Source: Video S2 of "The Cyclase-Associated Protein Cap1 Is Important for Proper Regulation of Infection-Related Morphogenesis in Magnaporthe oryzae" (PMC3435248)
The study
The authors identify proteins that associate with the adenylate cyclase Mac1, one of which is Cap1, and use gene deletion, domain deletion and fluorescent fusions to test what Cap1 does and where it is in the cell.

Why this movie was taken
It is one of a pair of hypha movies, with and without cytochalasin A (CytA), an inhibitor of actin elongation. The caption gives this one as CytA-treated, and the file order agrees; the visible frames carry no treatment label, so the treatment cannot be confirmed from the images. The strain is a CAP1-GFP transformant (made in a cap1 deletion mutant). Green is GFP and reports where Cap1 is; actin itself is not labelled. Left panel: GFP alone. Right panel: apparently the same field as a GFP and DIC composite. Clock HH:MM:SS, 00:00:00 to 00:00:29, 30 frames, about 1 s apart. Scale bar 5 µm. CytA dose and exposure time for hyphae are not stated.

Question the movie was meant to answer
Where is Cap1-GFP in the hypha under this treatment, and how does the signal move or change over time?

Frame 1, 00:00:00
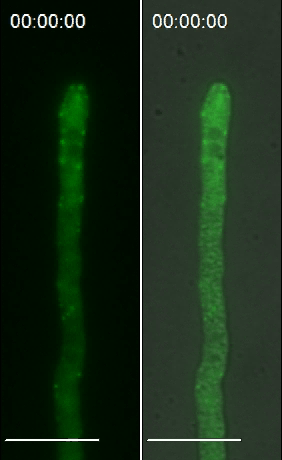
A *Magnaporthe* hypha grows at its tip, where secretory vesicles deliver membrane and wall material while, in other filamentous fungi, cortical actin patches just behind the apex drive endocytic recycling. Cap1 could link this machinery to signalling: it associates with the adenylate cyclase Mac1, which makes cAMP, and in other fungi CAP proteins bind actin monomers and help recycle them for new filaments. Cytochalasins block addition at filament barbed ends, so the experiment asks whether Cap1's placement and movement depend on continued actin assembly.

At this moment Cap1-GFP occupies two pools. A diffuse cytoplasmic pool is strongest in the apical few micrometres, and small puncta lie mostly along the cell edge, including the extreme tip. The puncta are most frequent over roughly the first 6 µm and sparser behind, apart from a small cluster farther back. Their cortical position fits actin patches, but without an actin label that remains an inference. Two rounded compartments behind the apex largely exclude Cap1, probably vacuoles or other organelles.

The hypha therefore still has tip-biased Cap1 and discrete puncta. If CytA is present as captioned, it has not abolished either, though a single frame cannot show whether the puncta move or turn over.

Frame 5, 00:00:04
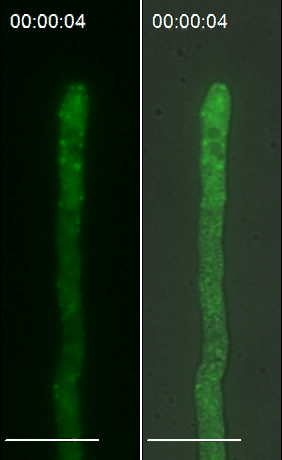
Cap1 stays anchored at most of its cortical sites over these four seconds. The puncta at the extreme tip, along the subapical edges and around the Cap1-excluding compartments can be matched from second to second with little displacement, so none is clearly travelling along the hypha. The diffuse pool keeps its apical bias.

Local changes are small. A spot beside the rear compartment becomes distinct from about 2 s and persists, while the one just ahead of it looks weaker by 4 s. The cluster farther back also changes its pattern, though focus could contribute there. This could be Cap1 exchanging at individual sites, but the changes are near the limit of what can be resolved.

Stationary puncta would fit stalled actin assembly. However, actin patches in yeasts typically last some 10–20 s and stay nearly still while assembling, so four seconds cannot separate stalled patches from normal ones. The tip does not measurably advance, which is uninformative over so short a time.

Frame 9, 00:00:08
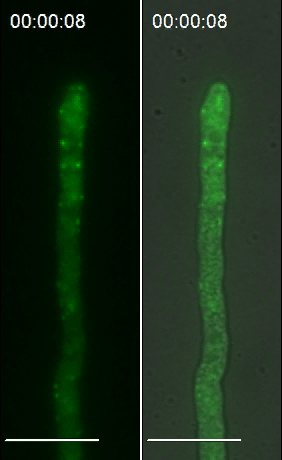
Cap1 is still held at fixed cortical sites, but the amount at individual sites is now changing. The punctum at the edge between the two Cap1-excluding compartments becomes brighter and more compact by 8 s, as does one just behind the rear compartment. Farther back along the same edge, a faint spot becomes more distinct. Meanwhile the spot beside the front compartment fades, with a fainter one distinct about 0.3 µm nearer the tip by 8 s, and the extreme-tip puncta weaken; the rearward cluster hardly changes. Mixed changes argue against simple bleaching, though the cell outline is also gaining contrast, so a focus shift could contribute.

Cap1 is probably exchanging between the cytoplasm and these sites, or the underlying structures are growing and shrinking. If CytA is active, this would mean some local turnover continues despite it, but GFP cannot show whether actin is assembling.

The cytoplasm behind the apical pool also starts to move. From 7 to 8 s the front compartment slides about 0.2 µm away from the tip and the rear border of the apical Cap1 pool follows it, while the cell outline and a dark granule beside the rear compartment stay put. This is internal movement, not stage drift. The spot opposite the rear punctum shifts about 0.2 µm rearward at 5 s, before that slide, and is only slightly farther back at 8 s. The apical bias persists, and the tip does not measurably advance.

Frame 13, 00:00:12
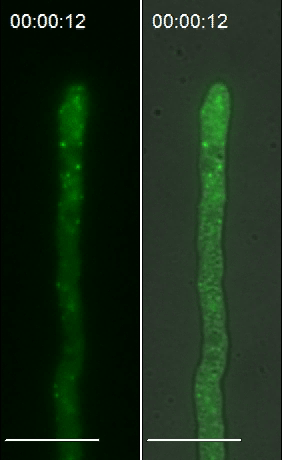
The cytoplasm behind the apical pool slides away from the tip, and at least one Cap1 site goes with it. Both Cap1-excluding compartments travel about 0.6-0.7 µm rearward in 4 s, the rear one passing the dark granule at the edge. Diffuse Cap1 fills the space they vacate, so the rear border of the apical pool extends back by about the same distance. The granule, the cell outline and most edge puncta stay nearly still, so this is local organelle and cytoplasm movement rather than stage drift or whole-hypha streaming.

The spot opposite the bright punctum leaves the edge and moves inward and rearward by about 0.6 µm over the same 4 s, keeping just behind the rear compartment. Its distance, direction and timing match the compartment's, so it was probably pushed or carried. Inward travel also resembles endocytic patches leaving the membrane in yeasts, but that is now the weaker reading. If CytA is active, it has not stopped organelle movement, whose driving force is unknown; microtubule motors, cytoplasmic flow or residual actin could all do it.

The punctum between the compartments becomes elongated or double from 9 to 11 s, one part trailing rearward, then compact and bright again at 12 s, as if the passing compartment drew it out. Fainter spots become distinct behind the mover. The apical bias persists and the tip does not measurably advance.

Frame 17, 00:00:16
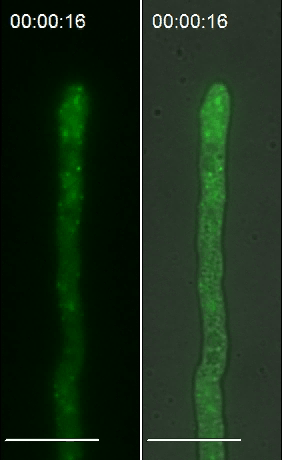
The compartments' rearward slide ends by about 13-14 s, and a second Cap1 site leaves its place as the cytoplasm settles. The punctum at the edge between the two compartments holds until about 13 s, starts to shift at 14 s, jumps some 0.4 µm tipward by 15 s and edges inward, now lying in the back of the apical Cap1 pool. The rear border of that pool also draws back tipward, by about 0.2 µm. By 16 s the punctum is dimmer and more diffuse.

In *Aspergillus nidulans*, actin patches hold still for about two thirds of their life, then make short moves toward or away from the tip before disappearing (PMC12422587), so a patch entering its motile phase would fit. Local recoil of cytoplasm after the organelle movement would fit too and would explain why it moves opposite to the earlier mover. The dimming could be loss of Cap1, motion or loss of focus, so disassembly cannot be claimed, and the jump leaves a small chance that a new spot replaced the old.

The earlier inward mover has stopped and weakened, just behind the rear compartment, which has also stopped. Most other sites stay nearly still. If CytA is active, some Cap1 structures can still leave their sites, though whether that needs actin assembly is unknown. The apical pool persists, without measurable tip advance.

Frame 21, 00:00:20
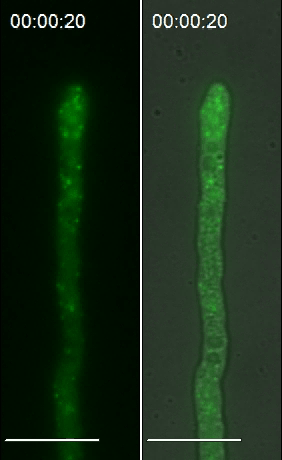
The Cap1 punctum that left the edge between the compartments has survived. It brightens again at 17 s, about 0.3 µm farther tipward, then slips back by a similar distance by 19 s and settles at the back of the apical pool. Its dimming at 16 s was therefore not disassembly, provided it is the same structure; by 17 s it had travelled some 0.9 µm tipward from its old site. Opposite it a second, previously faint punctum becomes distinct by 19 s, and an edge spot just ahead also strengthens.

Cap1 also reorganises just behind the rear compartment. The structure that travelled inward earlier becomes elongated at 17 s and breaks into faint, unresolved signal by 18 s. At 20 s a bright, compact spot stands about 0.4 µm behind its 16 s position. Either the same structure moved on through focus, or Cap1 gathered on a new one. The edge spot beside the front compartment is lost after 17 s. The compartment outlines also sharpen, so a focus change may contribute to these exchanges.

The bright edge punctum behind the rear compartment dims by 20 s but barely moves. It has been detectable since the start, so it has lasted at least 20 s. That is at or beyond typical actin-patch lifetimes, about 18 s for capping protein in fission yeast (PMC6977972) and 13-14 s for F-actin in *Aspergillus nidulans* (PMC12422587). A slowed patch would fit, but so would a different, stable structure or successive patches at one site.

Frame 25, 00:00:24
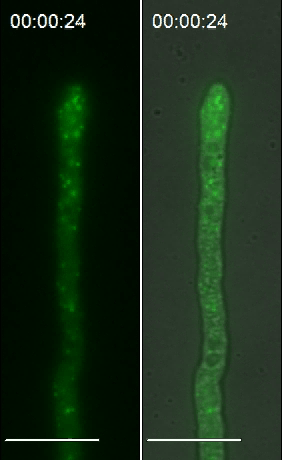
Cap1 keeps reorganising over short distances while its tip-biased pool holds. The clearest case is in the subapical cytoplasm well behind the rear compartment: a new punctum becomes distinct just inside an edge spot at 21 s, where there had been only faint signal, and brightens by 23 s, while the edge spot fades out by 23 s. Both are visible together at 21-22 s, so this is not one structure simply moving inward. Cap1 probably leaves one site as it gathers at another, although splitting or a focus change is possible. The new punctum then only jitters, by about 0.2 µm between seconds.

Between these sites and the rear compartment, a diffuse patch condenses into a compact spot by 24 s, and so does signal in the rearmost hypha. If CytA is active, it has not stopped new Cap1 foci from forming, though this does not show that actin is polymerising.

The persistent edge punctum does not recover its earlier brightness. It fades a little further and shifts tipward by some 0.2 µm, but has not gone after 24 s, so any loss of Cap1 there is slow. The compartments no longer travel, and the three puncta at the back of the apical pool stay put.

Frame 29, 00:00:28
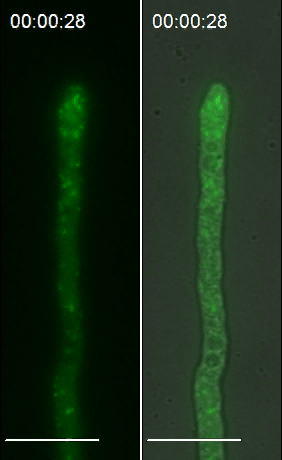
One Cap1 punctum forms, moves and fades in the cytoplasm well behind the rear compartment. It is probably the focus that became distinct at 21 s, so the earlier jitter would have come before real travel. It crosses the hypha by about 0.6 µm between 24 and 27 s, drifting rearward until 26 s and slightly back by 27 s. It is bright and compact until 26 s, then dims and is still faintly visible at 28 s, so its loss is not complete. Formation, movement and fading within about 8 s resemble the motile end of a fungal actin patch, although drift out of focus could also explain the fading. Here no resolved compartment moves alongside it, unlike the earlier rearward mover. The bent, slow path (roughly 0.2 µm/s) gives no evidence of steady motor transport.

Near the tip, Cap1 is more stable: the persistent edge punctum wobbles and dims, and two of the three sites at the back of the apical pool hold, while the third shifts about 0.2 µm tipward at 27 s. Several small edge spots farther back weaken, but some blurring contributes.

The tip has not measurably advanced in 28 s. In the untreated hypha of the companion movie it advances about 0.4 µm in the same time, so growth here is slower or stopped. That fits active CytA, though one hypha of each cannot establish the cause.

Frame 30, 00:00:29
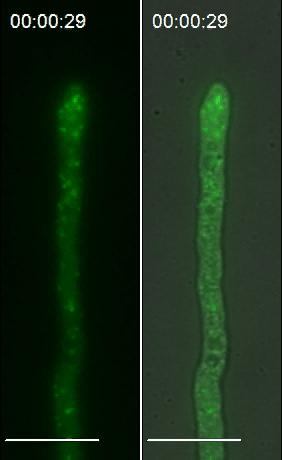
Cap1 shows only small local changes in this final second, and its overall distribution holds. The least steady of the three puncta at the back of the apical pool now lies about 0.2 µm outward and tipward, closer to the edge, while its two neighbours stay put. A faint spot was already present near that edge position a second or two earlier, so Cap1 gathering on a neighbouring site is as likely as real movement. The persistent edge punctum beside the rear compartment stays in place, dim but present after 29 s. The focus that crossed the hypha fades further, to less than half its peak contrast. A rounded compartment behind the subapical cluster becomes clearer, so organelle motion or a slight focus change could contribute.

Over 29 s, Cap1 kept its apical bias. Some sites lasted throughout, others were displaced along with the local shift of compartments and cytoplasm, and a few foci formed, moved less than a micrometre or faded. If CytA is active, it has not dispersed Cap1 or frozen every focus. The untreated hypha instead holds Cap1 in a dense subapical collar that rearranges within seconds while the tip advances. That contrast fits a drug effect, but more hyphae are needed, and whether these foci contain actin requires an actin label.

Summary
Cap1 associates with the adenylate cyclase Mac1, and in other fungi CAP proteins bind actin monomers and sit on cortical actin patches, so Cap1 may connect cAMP signalling to actin at the growing tip. Throughout the movie, Cap1-GFP forms a diffuse cytoplasmic pool strongest in the apex, plus small puncta. At 0 s most puncta lie along the cell edge, including the extreme tip. Many sites hold until about 8 s while individual intensities change. The main event runs from about 8 to 13 s: two Cap1-excluding compartments behind the apex slide about 0.8 µm rearward, and the apical pool extends into the space. One focus moves inward and rearward by about 0.6 µm just behind the rear compartment, so it was probably carried. As this movement ends, a punctum at the edge between the compartments shifts tipward by up to 0.9 µm (13-17 s), slips back and settles at the back of the apical pool. Another focus becomes distinct at 21 s, crosses the hypha and fades by 28-29 s. By 24-29 s about half of the detected puncta appear inside the outline, although the cell outline and organelles changed contrast too, so focal change probably contributes. The tip did not measurably advance.

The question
The movie answers this in part. Cap1-GFP is cytoplasmic with an apical bias, and punctate at the edge and inside the hypha. Most tracked foci stay within a few tenths of a micrometre; a few move 0.6-0.9 µm, and the two largest near-tip displacements coincide with or directly follow the shift of the compartments. No sustained long-distance transport is seen. In the untreated companion movie (one hypha), Cap1-GFP is concentrated in a dense subapical collar, starting about 1 µm or more behind the apex, that rearranges within seconds, and the tip advances about 0.4 µm in 28 s. The present hypha has a more diffuse apical pool, puncta at the extreme tip, slower change in its near-tip pattern and no measurable growth. This is what impaired actin assembly might produce, but the two hyphae differ in width and sharpness, and one of each cannot establish a drug effect. The images cannot confirm CytA activity or whether puncta contain actin.

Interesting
1. Cap1 puncta lie at the extreme tip here, which the untreated collar leaves nearly empty. In *Neurospora*, endocytic patches form an apical cap in slow-growing tips and a subapical collar in faster ones (PMC12387980), so stopped growth alone could cause this arrangement. Confidence is moderate for the difference between these two hyphae and low for the cause. Imaging one hypha before, during and after washout of CytA, with a growth record, would separate drug effect from growth state.

2. The edge punctum behind the rear compartment remains detectable throughout, brightening to about 10 s and then slowly fading, whereas F-actin stays in *Aspergillus nidulans* patches for about 13-14 s (PMC12422587). It could be a slowed patch, successive patches at one site, or a stable structure. Some persistence is not specific to treatment: the untreated hypha also keeps an internal focus far behind its tip for more than 20 s. Lifetimes from many puncta, with an actin-patch marker and with and without CytA, would test this.

3. One focus becomes distinct, moves inward and fades within about 8 s (21-29 s) with no visible compartment moving beside it, as the motile end of an actin patch might. If CytA is active, some turnover may be resistant to it. Confidence is low to moderate, since tracking and focus are uncertain. Two-colour imaging with fimbrin or Lifeact, fast z-stacks and an actin control for the drug would test it.

